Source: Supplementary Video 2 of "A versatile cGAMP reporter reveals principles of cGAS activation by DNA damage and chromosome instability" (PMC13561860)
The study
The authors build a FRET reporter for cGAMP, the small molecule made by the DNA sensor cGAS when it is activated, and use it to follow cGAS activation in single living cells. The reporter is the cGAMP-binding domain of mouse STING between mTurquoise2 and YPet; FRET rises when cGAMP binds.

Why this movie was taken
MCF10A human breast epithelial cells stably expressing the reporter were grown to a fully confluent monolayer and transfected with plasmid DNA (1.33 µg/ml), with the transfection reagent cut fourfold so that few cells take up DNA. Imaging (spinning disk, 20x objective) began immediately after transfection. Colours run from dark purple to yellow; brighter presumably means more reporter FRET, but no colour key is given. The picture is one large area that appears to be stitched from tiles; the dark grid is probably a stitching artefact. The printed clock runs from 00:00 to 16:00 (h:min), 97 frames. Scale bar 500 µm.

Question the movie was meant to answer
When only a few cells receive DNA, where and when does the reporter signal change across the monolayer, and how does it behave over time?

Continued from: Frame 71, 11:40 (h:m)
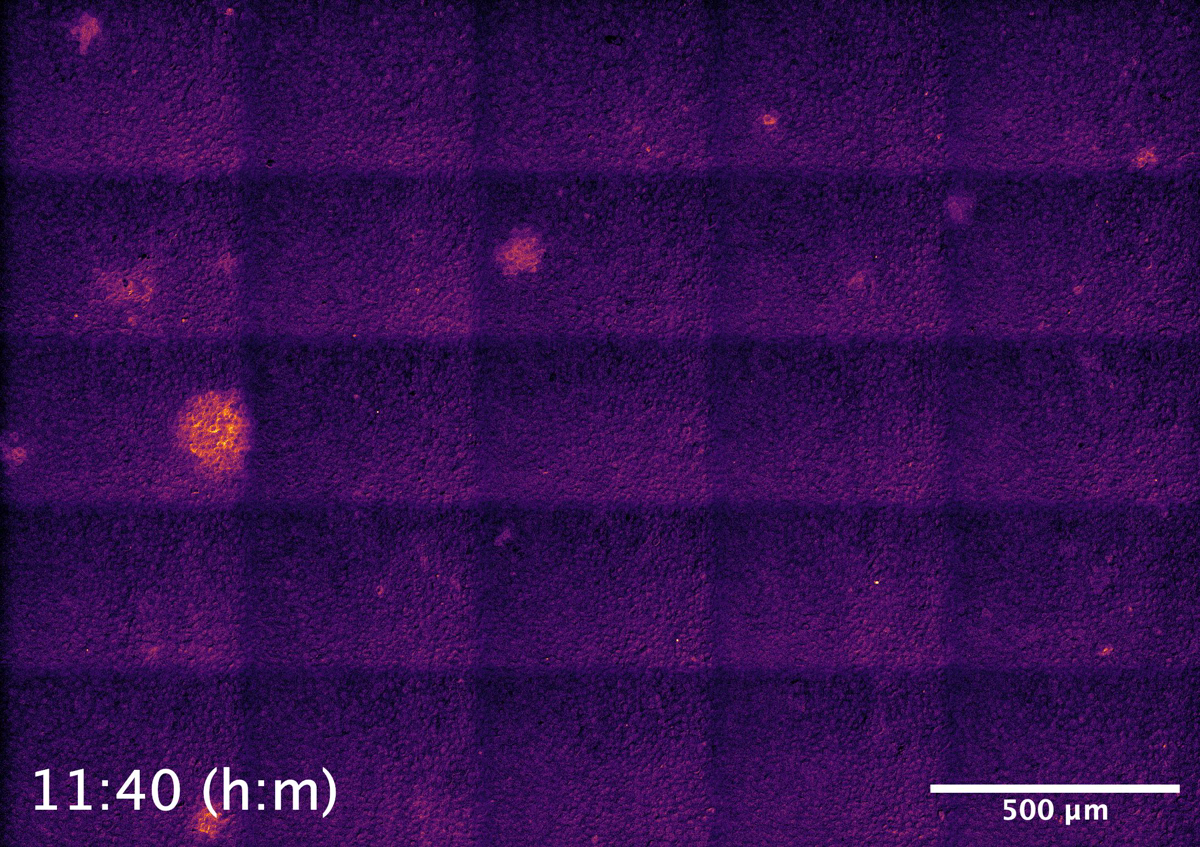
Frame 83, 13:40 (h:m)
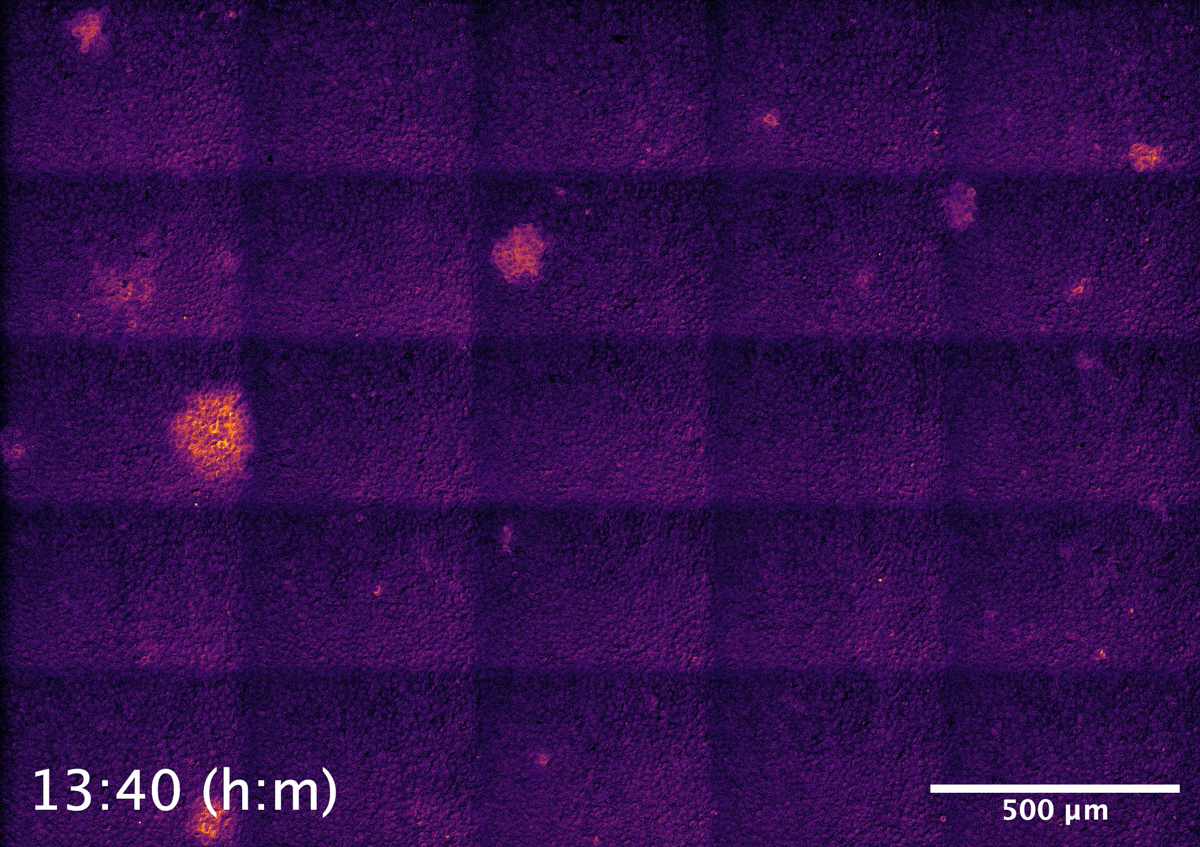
The cGAMP-responding patches are now diverging, probably because each is set by its own balance of production, sharing and loss. The large patch still expands, to roughly 165 by 190 µm, but its added area over these two hours is less than half that of the previous two. Its interior stays bright while its margin grades off more softly, as expected if supply is nearing the rate at which cGAMP is exported or diluted outward.

The second focus reaches about 110 by 120 µm, with fairly even signal among its cells. The lower-left margin focus is about 100 µm wide with strongly raised cells, and the upper-left group also grows. At upper right, one group spreads to about 75 by 100 µm while remaining dim, whereas its neighbour nearer the edge both brightens and spreads, from about 55 by 45 to 85 by 60 µm. Differences in source strength or cell coupling could explain this.

Small foci growing at right and a new one at lower middle fit continued staggered activation. The left-margin group fades and the mid-right group slips slightly, so responses can decline, and the original cluster also looks dimmer and more diffuse.

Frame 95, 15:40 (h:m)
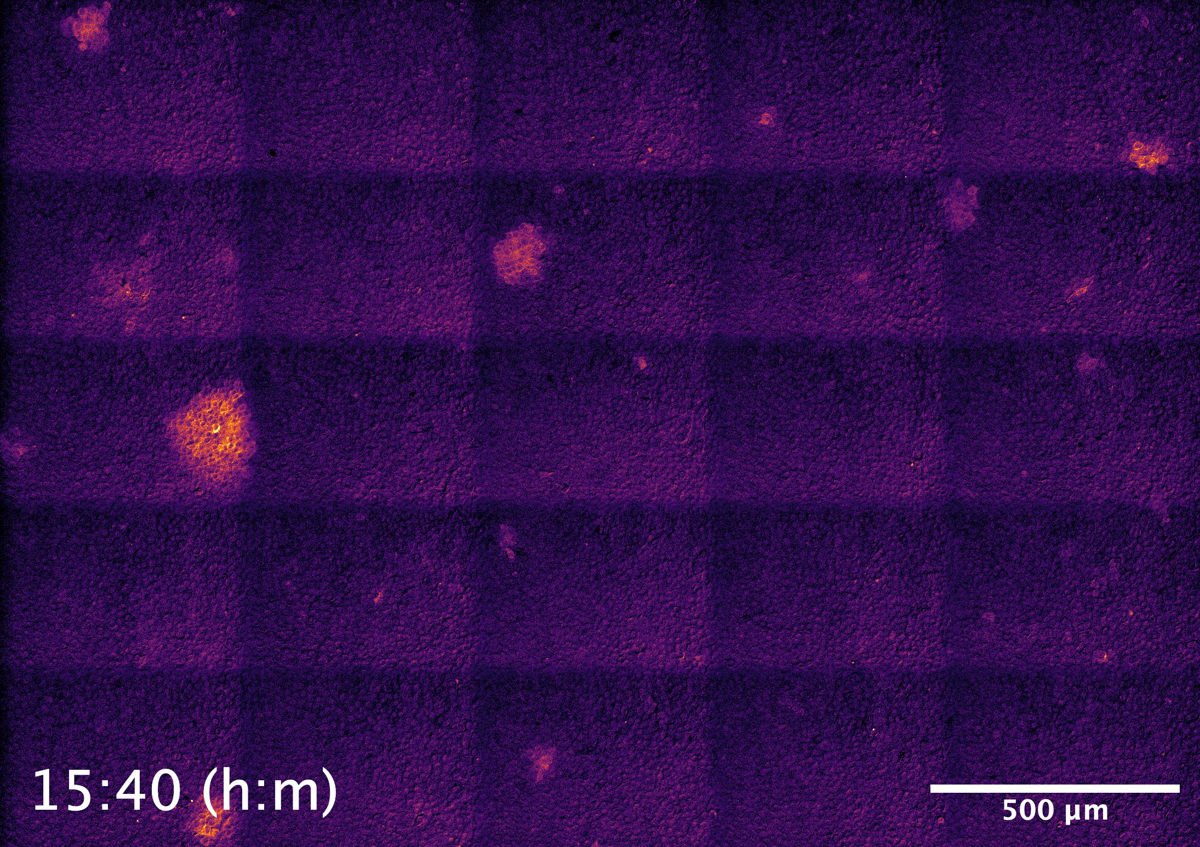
The sheet's largest cGAMP responses are approaching a balance between supply and loss, while several smaller or later sources are still growing. The large patch creeps outward to roughly 175 by 210 µm, with a bright interior and a soft margin, so cGAMP still reaches new cells slowly but without a fresh burst. Since its first cells have stayed high for over eight hours, production probably continues, although slow cGAMP turnover or slow release from the reporter could also sustain them. Near its middle, the very bright ring-shaped cell, distinct for hours already, narrows to a bent wedge from about 14:00 and is a compact cup by 15:40. It could be rounding, dying or being squeezed by neighbours. It lies about 30 µm from where the response first lit, so it need not be the DNA-positive cell.

The second focus and the lower-left margin focus have nearly stopped expanding, the latter now reaching the edge of the imaged area. The dim upper-right group fades slightly, whereas the brighter group near that edge recruits more neighbours and now covers a similar area. The upper-left group also still widens. The lower-middle focus grows from one or two cells to roughly 60 µm, and a new small spot appears near the centre by 15:00. Most of the epithelium remains at baseline, so cGAMP spread is still local at nearly 16 hours.

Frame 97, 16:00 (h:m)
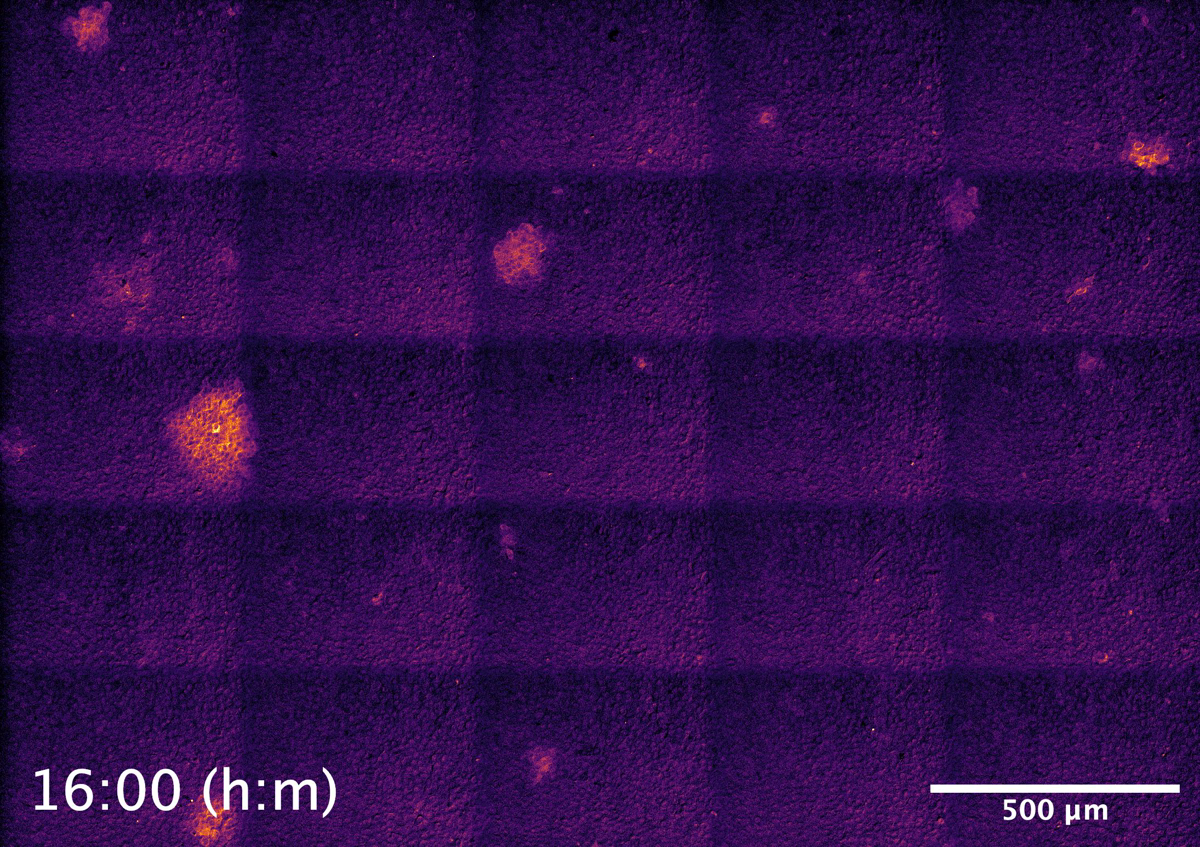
The epithelium is essentially holding its pattern over these last 20 minutes: no patch gains or loses cells beyond flicker, and no new source appears. The large patch keeps its bright interior, soft margin and central bright ring-shaped cell, so whatever has reshaped that cell has neither removed it nor ended its neighbours' response.

A patch that stays bright yet barely advances fits continuing cGAMP supply matched by loss. Another possibility is that cGAMP is held by STING and by the reporter itself, which could slow its spread and prolong the signal.

Across 16 hours, about a dozen scattered foci switched on, many hours apart, and several recruited neighbours as contiguous islands while most of the sheet stayed at baseline. That supports local cell-to-cell sharing of cGAMP, probably through gap junctions. Blocking connexins, or mixing in cGAS-deficient receivers, would be needed to prove the route and exclude neighbours making their own cGAMP.

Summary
Plasmid that reaches the cytosol should activate cGAS, which makes cGAMP; cGAMP binding to the STING-based sensor raises its FRET. In a companion movie with similar display colours, the STING ligands DMXAA and diABZI brighten whole sheets, which supports reading brighter as higher FRET. The confluent MCF10A sheet stayed mostly at baseline for hours, apart from a bright cluster present at 00:00, before transfected DNA could plausibly have acted. Baseline fell by over a third in the first three to four hours, evenly, then held. A small, weak group at the left margin was visible by 03:40, strengthened until about 05:40, held for hours and faded after about 12:00.

The clearest response began at 07:00–07:20 as a core of about one cell. It recruited dozens of neighbours, spanning about 110 by 140 µm at 09:40 and 175 by 210 µm at 15:40, with its advance slowing while its interior stayed bright. A strong focus at the lower-left margin, partly under the clock, began around 09:00 and reached about 100 µm. Another appeared around 10:00 and plateaued near 110 by 120 µm. Others arose at upper left, upper right and lower middle, some still growing late. Staggered DNA escape from endosomes probably explains the timing. The islands fit cGAMP sharing between touching cells, with each island's size set by supply, coupling and loss.

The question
The movie answers where, when and how long clearly, but the mechanism only partly. Reporter signal rises at about a dozen scattered foci, many starting hours apart and mostly after 07:00, and several grow into contiguous islands while most of the sheet stays at baseline. The 07:40 and 13:40 frames show the main focus growing from about one cell to a large patch; 16:00 shows it still bright more than eight hours after onset, while weaker groups, such as the left-margin one, fade. Contiguous growth favours cell-to-cell cGAMP transfer, probably through gap junctions; connexin-dependent cGAMP transfer is known from other cells [PMC6989113]. The plasmid is not visible and there is no untransfected, cGAS-deficient or connexin-blocked control, so neither source nor route is proven.

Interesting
1. The large patch nearly stops advancing while its interior stays bright. Supply may match loss, or STING and the reporter may hold cGAMP and slow its spread. The slowing is clear, its cause uncertain. Varying reporter level, or adding a cGAS inhibitor once the patch has formed, would separate binding from continuing production.

2. Islands of similar size differ in strength: by 15:40 two upper-right groups cover nearly the same area, yet one is much brighter and still growing while the other is dim, has no obvious bright core and is fading. The dim group may have a weak, short-lived or lost source. I am fairly sure of the difference, not of the reason. Labelled plasmid with single-cell tracking, plus mixing in connexin-deficient cells, would test source strength against coupling.

3. A very bright ring-shaped cell stands out inside the large patch by 11:20 and narrows from about 14:00, while its neighbours stay high. It lies about 30 µm from the first-lit cell, so it may be a recruited neighbour or a second source rather than the original one. Confidence is low, because rounding alone could raise the signal. Labelled plasmid with a death dye, or laser ablation of that cell, would test whether neighbours depend on it.

